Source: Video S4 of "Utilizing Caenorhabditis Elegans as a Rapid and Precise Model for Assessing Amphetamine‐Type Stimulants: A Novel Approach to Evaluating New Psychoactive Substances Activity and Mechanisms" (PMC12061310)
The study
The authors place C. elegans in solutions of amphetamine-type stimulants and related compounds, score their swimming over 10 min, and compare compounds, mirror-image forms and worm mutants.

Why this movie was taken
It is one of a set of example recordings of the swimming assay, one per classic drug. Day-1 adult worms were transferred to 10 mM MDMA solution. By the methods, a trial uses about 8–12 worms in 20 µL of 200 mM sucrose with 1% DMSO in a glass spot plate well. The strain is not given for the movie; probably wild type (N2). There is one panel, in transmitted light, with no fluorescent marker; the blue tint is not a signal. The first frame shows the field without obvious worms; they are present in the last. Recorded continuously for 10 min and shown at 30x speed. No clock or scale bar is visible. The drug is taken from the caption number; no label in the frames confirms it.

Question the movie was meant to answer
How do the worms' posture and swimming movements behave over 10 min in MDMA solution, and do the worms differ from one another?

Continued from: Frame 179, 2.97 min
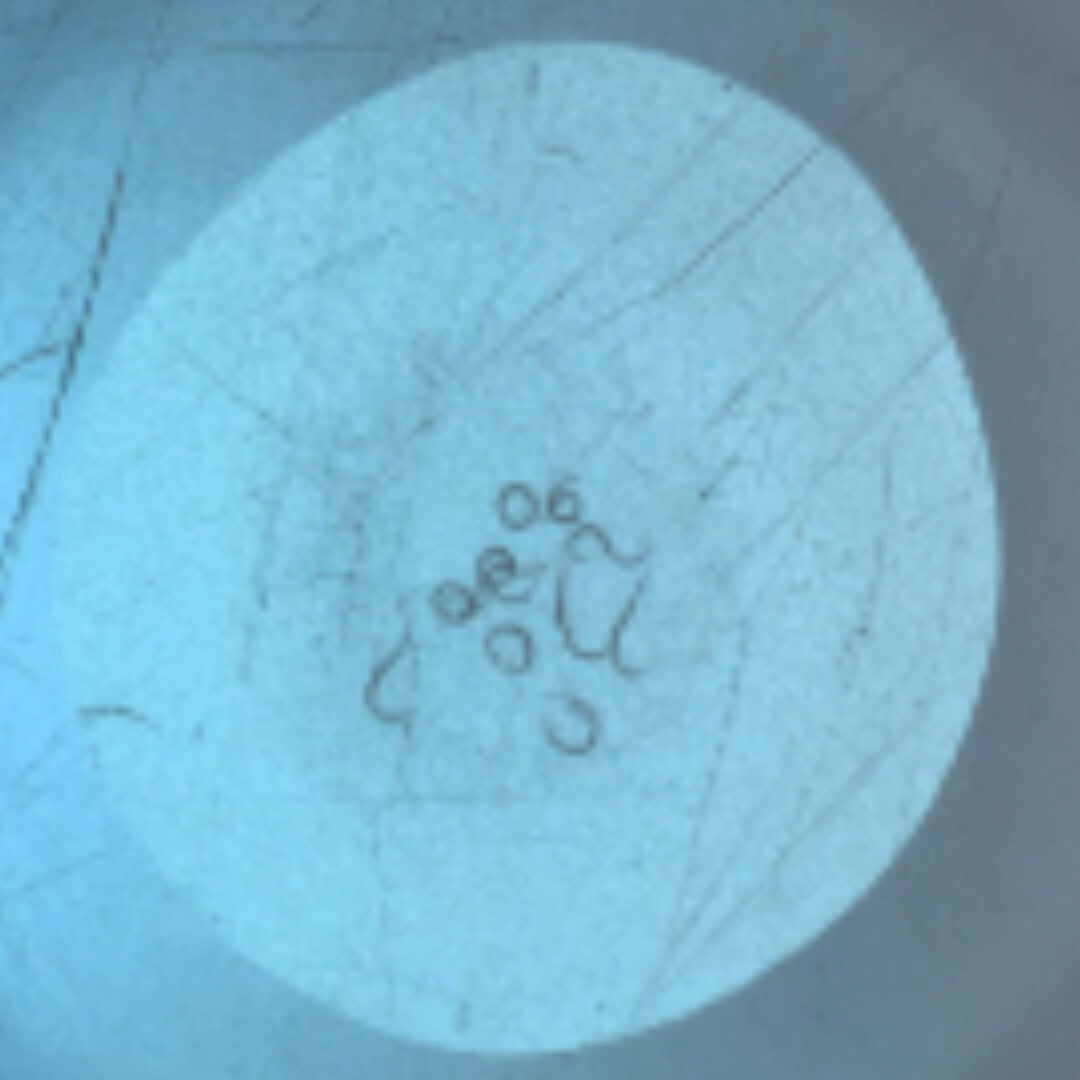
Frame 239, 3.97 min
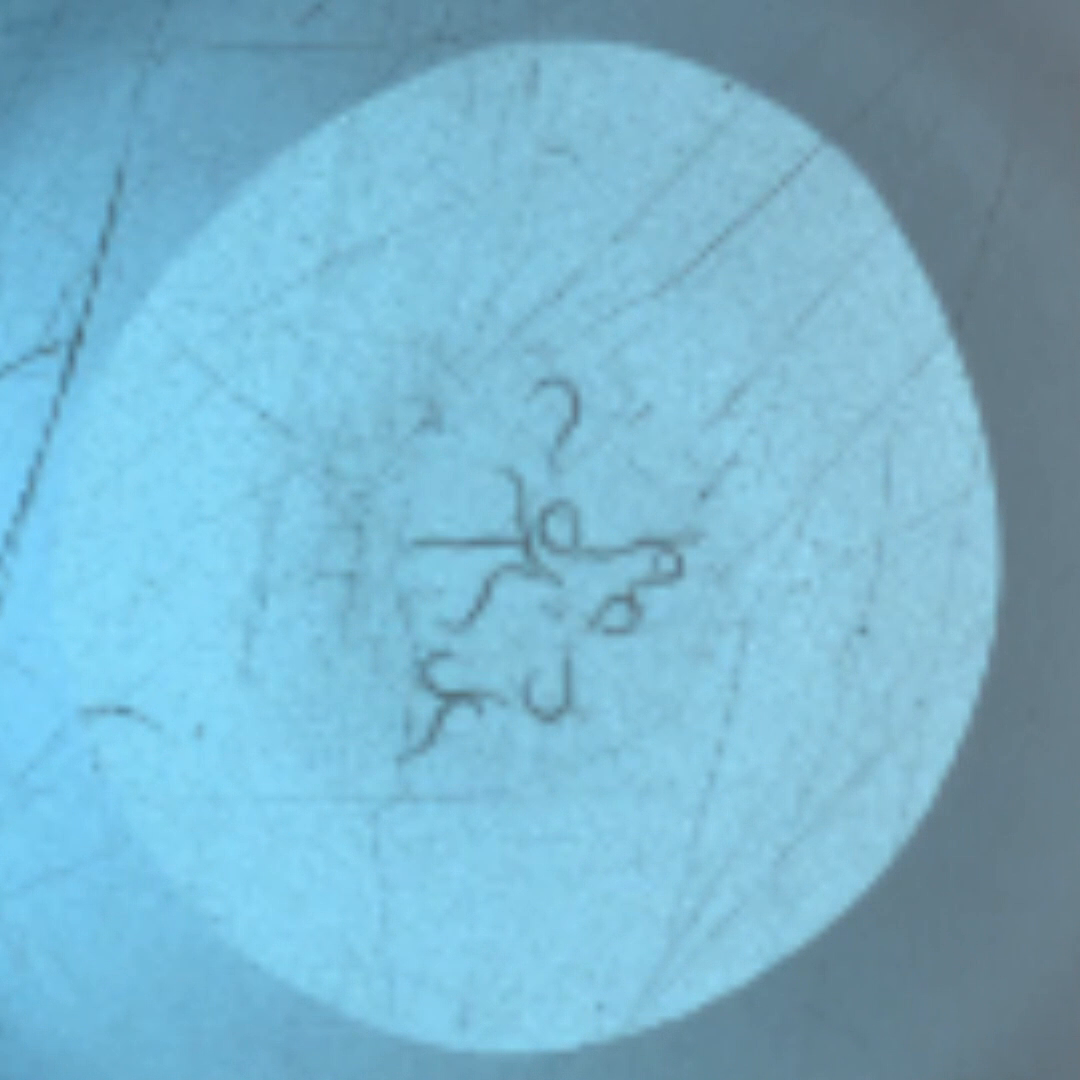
The worms keep switching between one-sided coiling and ordinary bending, and coiling is less common at the end of this minute than at its start. The rings mostly open into S-shapes within about twenty seconds, several re-form soon after, and only about three closed or nearly closed loops remain among hooked and extended bodies. With such swings, this is not yet evidence of recovery or adaptation to MDMA.

A worm at the edge of the group is probably the same animal throughout: it passes repeatedly from a ring to an S and to hooks that open in different directions, often within a few seconds. If so, its circuit can release a coil and contract the opposite side again, so probably the timing of reversal is impaired rather than the muscle.

The worm that held a coil earlier behaves differently. Its ring loosens into a spiral with one free end that swings out and back, but the other end stays curled in nearly the same place all minute. This is probably a coil partly released at one end, so bend reversal may fail in only part of its body, and the moving end shows that it is not inactive.

One body is almost perfectly straight; a pause, a passing phase or two worms end to end could explain this, and a single view cannot show paralysis.

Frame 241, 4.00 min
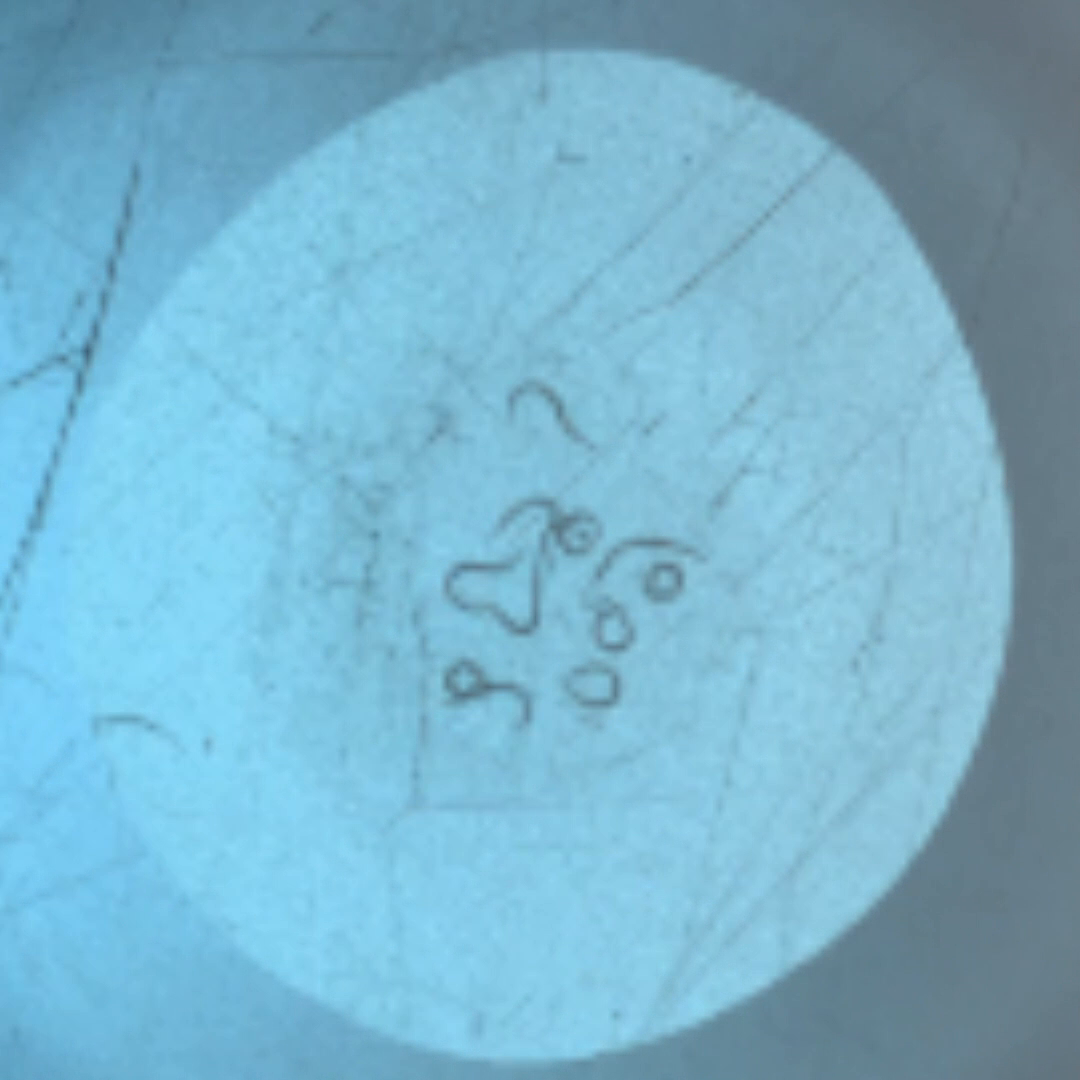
Several worms swing into strong one-sided bending within about two seconds, so the drop in coiling I noted a moment ago was a passing phase, not a trend. About five closed or nearly closed loops now lie in the group, against three before. The U-shaped worm at its edge has probably closed into a ring, and another worm has looped only one end, leaving the rest extended. That partial loop suggests that excess contraction can be confined to part of the body, although crossing bodies could mimic it.

The almost straight worm is no longer seen as such; a long, sinuous outline and arcs lie nearby, so it was probably between bends rather than paralysed. Coils forming this fast fit active muscle contraction.

The scratches and the thin arc shifted together, so the well or camera moved, and changes in position say little about swimming. A jolt could also have prompted touch-evoked turning, so MDMA need not explain this burst.

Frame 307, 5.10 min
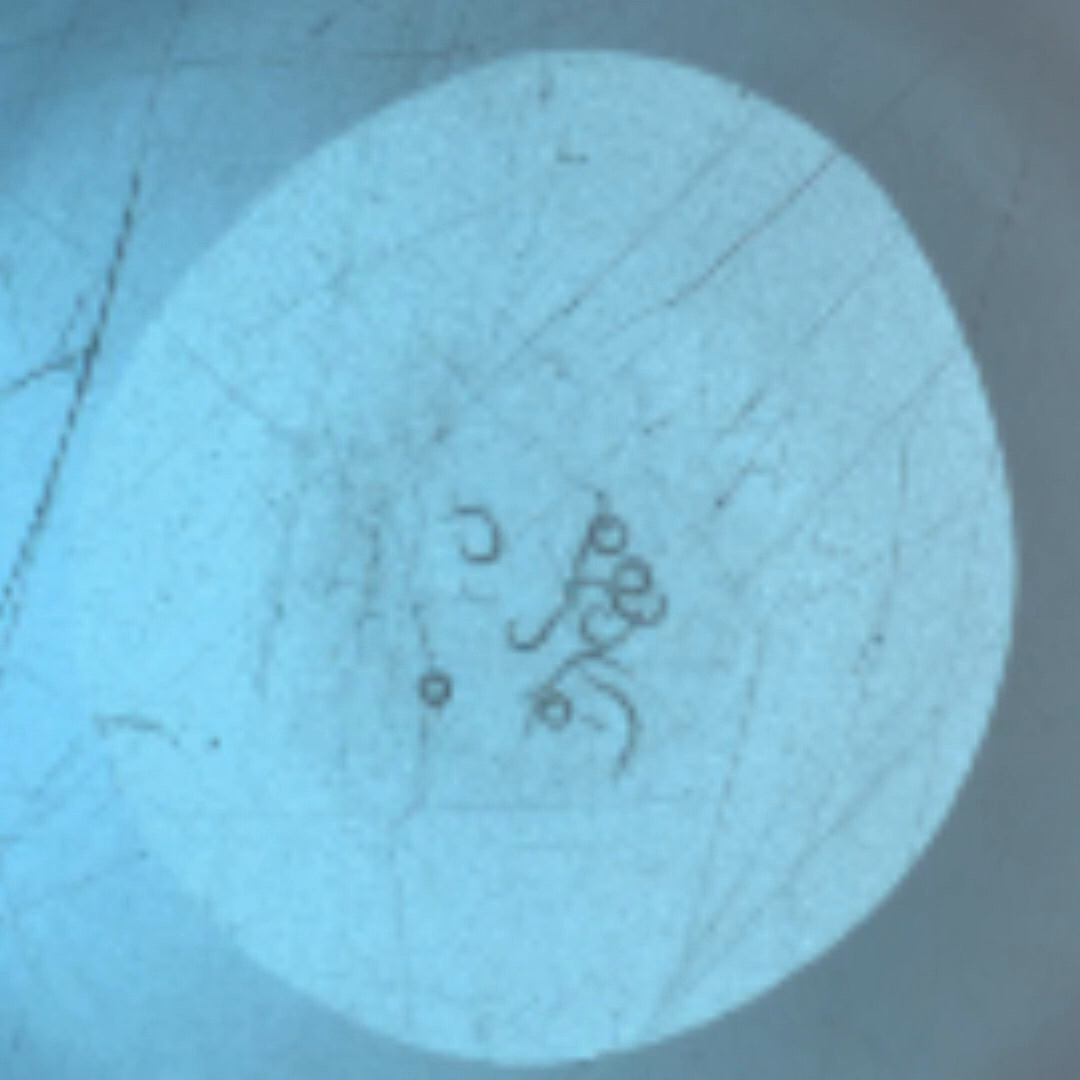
Coiling now persists across the group, with roughly four to six closed or nearly closed loops for most of this minute, so a brief touch response to the jolt is a less likely explanation. The worms also differ in how long they hold the posture. A worm apart from the group, probably the same one throughout, winds into a very small ring, springs open into a broad bend twice about four seconds apart, and winds up again within about two seconds each time. Its body is too long for one turn of that ring by about a third, so it probably overlaps itself, with muscle along most of one side contracted together.

In contrast, the worm that held the loosened spiral has probably drawn its free end in and lies closed in nearly the same place, and a second ring has settled beside it on the far side of the group, often crossed by neighbours. Holding and switching worms therefore coexist in the same solution.

The separate worm's opening argues against fixed contracture. Probably its motor circuit still switches sides, but too late or too weakly to stop the coil. Altered amine or acetylcholine signalling could do this; posture cannot distinguish them. Across the group, outlines still change between frames nearly as much as before, so neither steady worsening nor recovery is evident.

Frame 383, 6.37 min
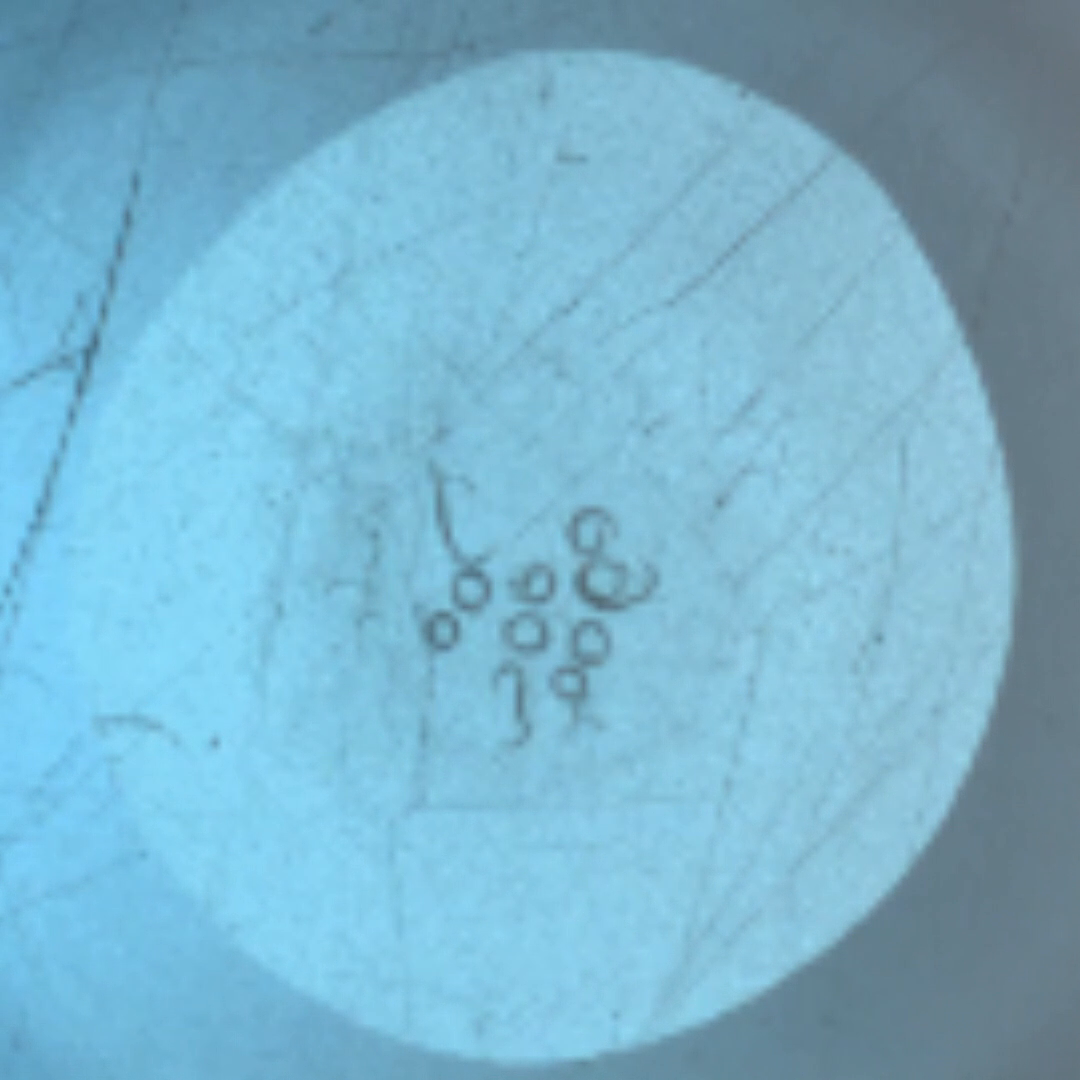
Coiling now involves most of the worms at its peaks. About eight closed or nearly closed loops are present early in the interval and again at its end, more than the roughly six at the earlier peak, with a partial loosening between. The response may therefore be deepening, although the swings are still large.

Worms also hold coils longer. The small ring apart from the group, probably the same worm as before, opens into a hook at 5.17 and again at 5.23 min, then appears closed in every view for the rest of the interval, just over a minute, while drifting back toward the others. On the group's far edge the long-held coil and the ring beside it stay almost in place, and from about 5.7 min another worm lies around that ring in a broad C that hardly changes. Meanwhile, other bodies stretch out or form S-shapes, so the muscle of those worms still contracts on both sides. Over the whole group movement is beginning to fall: about two thirds of the worms' outline now stays put over two seconds, against about half in the first four minutes.

Rising drug inside the body could be making the motor circuit slower to reverse one-sided contraction, but fatigue or prolonged sucrose exposure could contribute, and crowding makes outlines overlap more. Straight bodies touching rings may be partly looped worms or simply neighbours.

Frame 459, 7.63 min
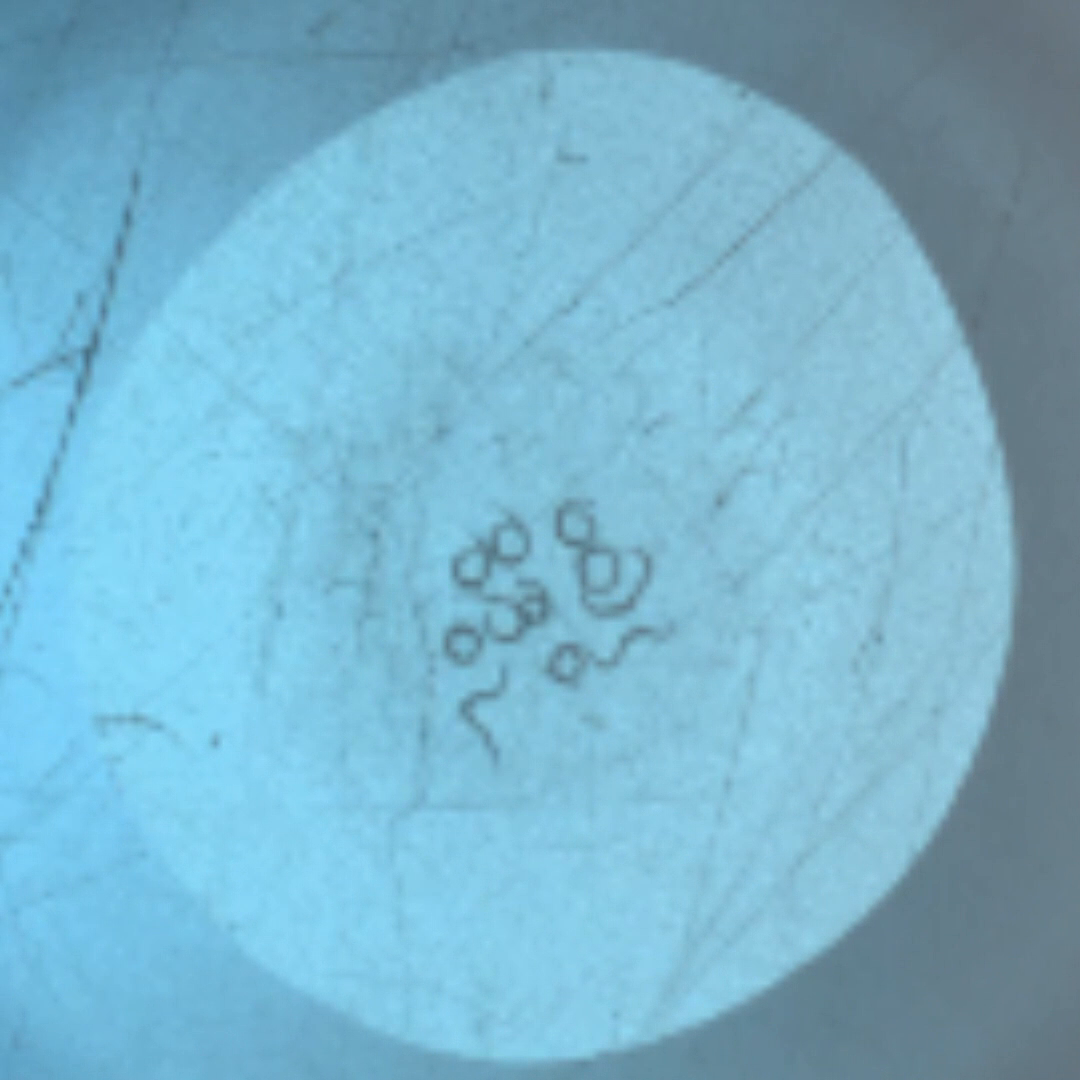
The group has now probably split into worms that hold a strong bend and worms that still switch. On the far side, three worms lie together almost unmoved: a ring, the broad C around it, and the coil beside them. The far-side ring was a loose spiral that closed further, so that worm's muscle was probably still active. The small ring I have been following also stays nearly in place, but it widens near 6.6 min and at 7.27 min loosens into a wide horseshoe before closing again two seconds later. Its coil is therefore still under active control, and brief openings by the others could be missed. A held coil could be sustained contraction or coiled paralysis.

Other worms unwind and rewind within tens of seconds. Coiling peaks at about nine loops partway through, partly loosens, then returns to about six or seven, so the number of coils has risen only modestly. Stillness is increasing more clearly: about three quarters of the worms' outline now stays put over two seconds.

Two free worms now carry several alternating bends along the body, closer to a crawling wave than to swimming's single C. Their circuits still pass bends along. Dopamine-favoured crawling is a possible explanation, but coil release could give the same shapes.

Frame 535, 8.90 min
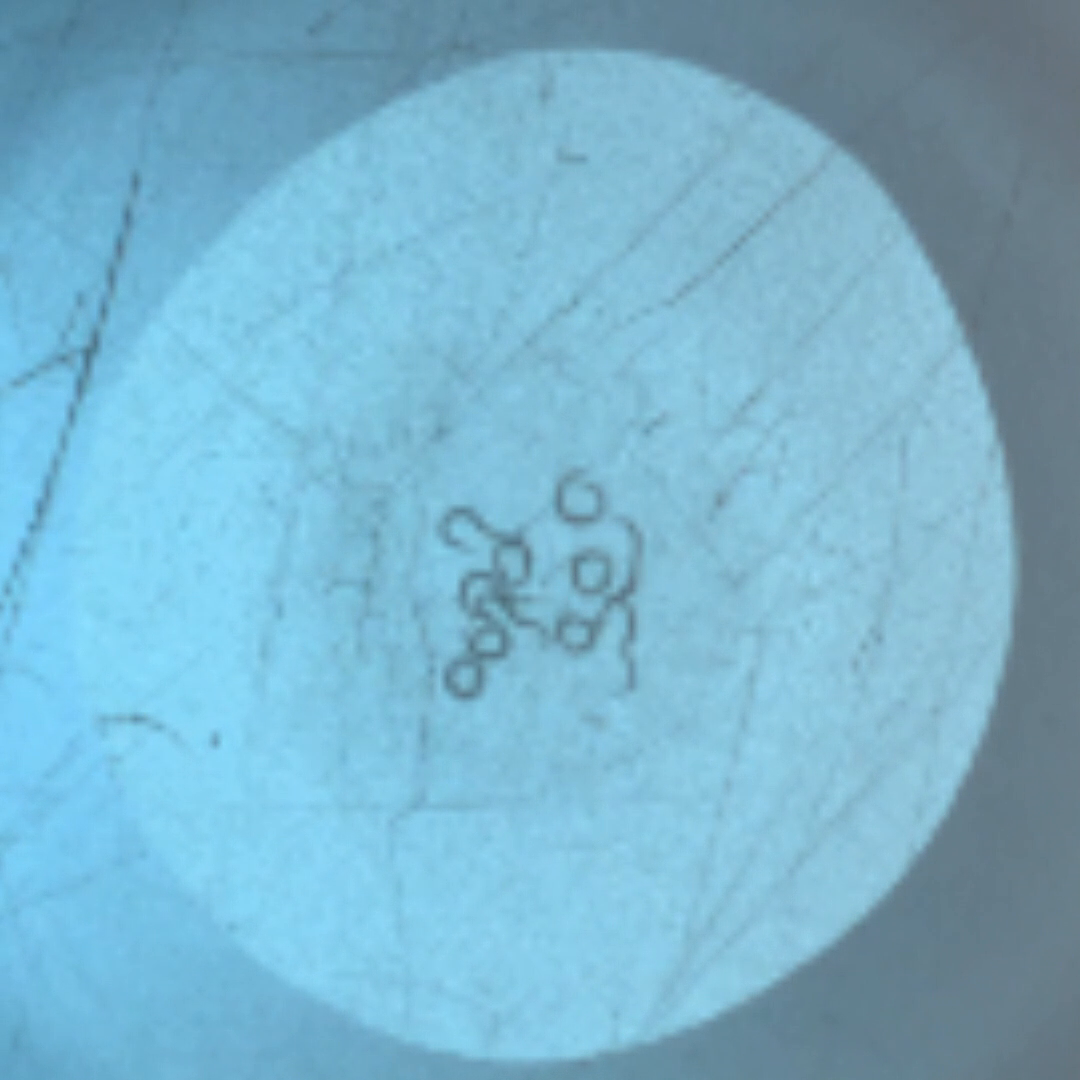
The split between worms that hold a bend and worms that still switch persists, and the held postures now last through the whole interval. The small ring at the group's edge and the far-side ring stay closed in nearly the same places, while a third worm beside them only loosens and tightens its spiral. The broad C around the far-side ring also keeps its bend; it looks longer at times because another worm touches its end, and at the close that neighbour lies end to end with it as one long, shallow curve. From about 8.7 min a second ring rests against the small edge ring and stays closed too. These worms could be in sustained contraction or coiled paralysis, but the spiral's small movements show that at least one still has working muscle.

Other worms uncoil early, leaving about four or five loops, then rewind to about eight before ending near seven. The count of coils therefore looks like a fluctuating plateau, while movement keeps falling.

Several worms loop one end while the rest stays extended, supporting local failure of bend reversal or propagation. MDMA-altered amine or acetylcholine signalling could cause this, though fatigue remains possible.

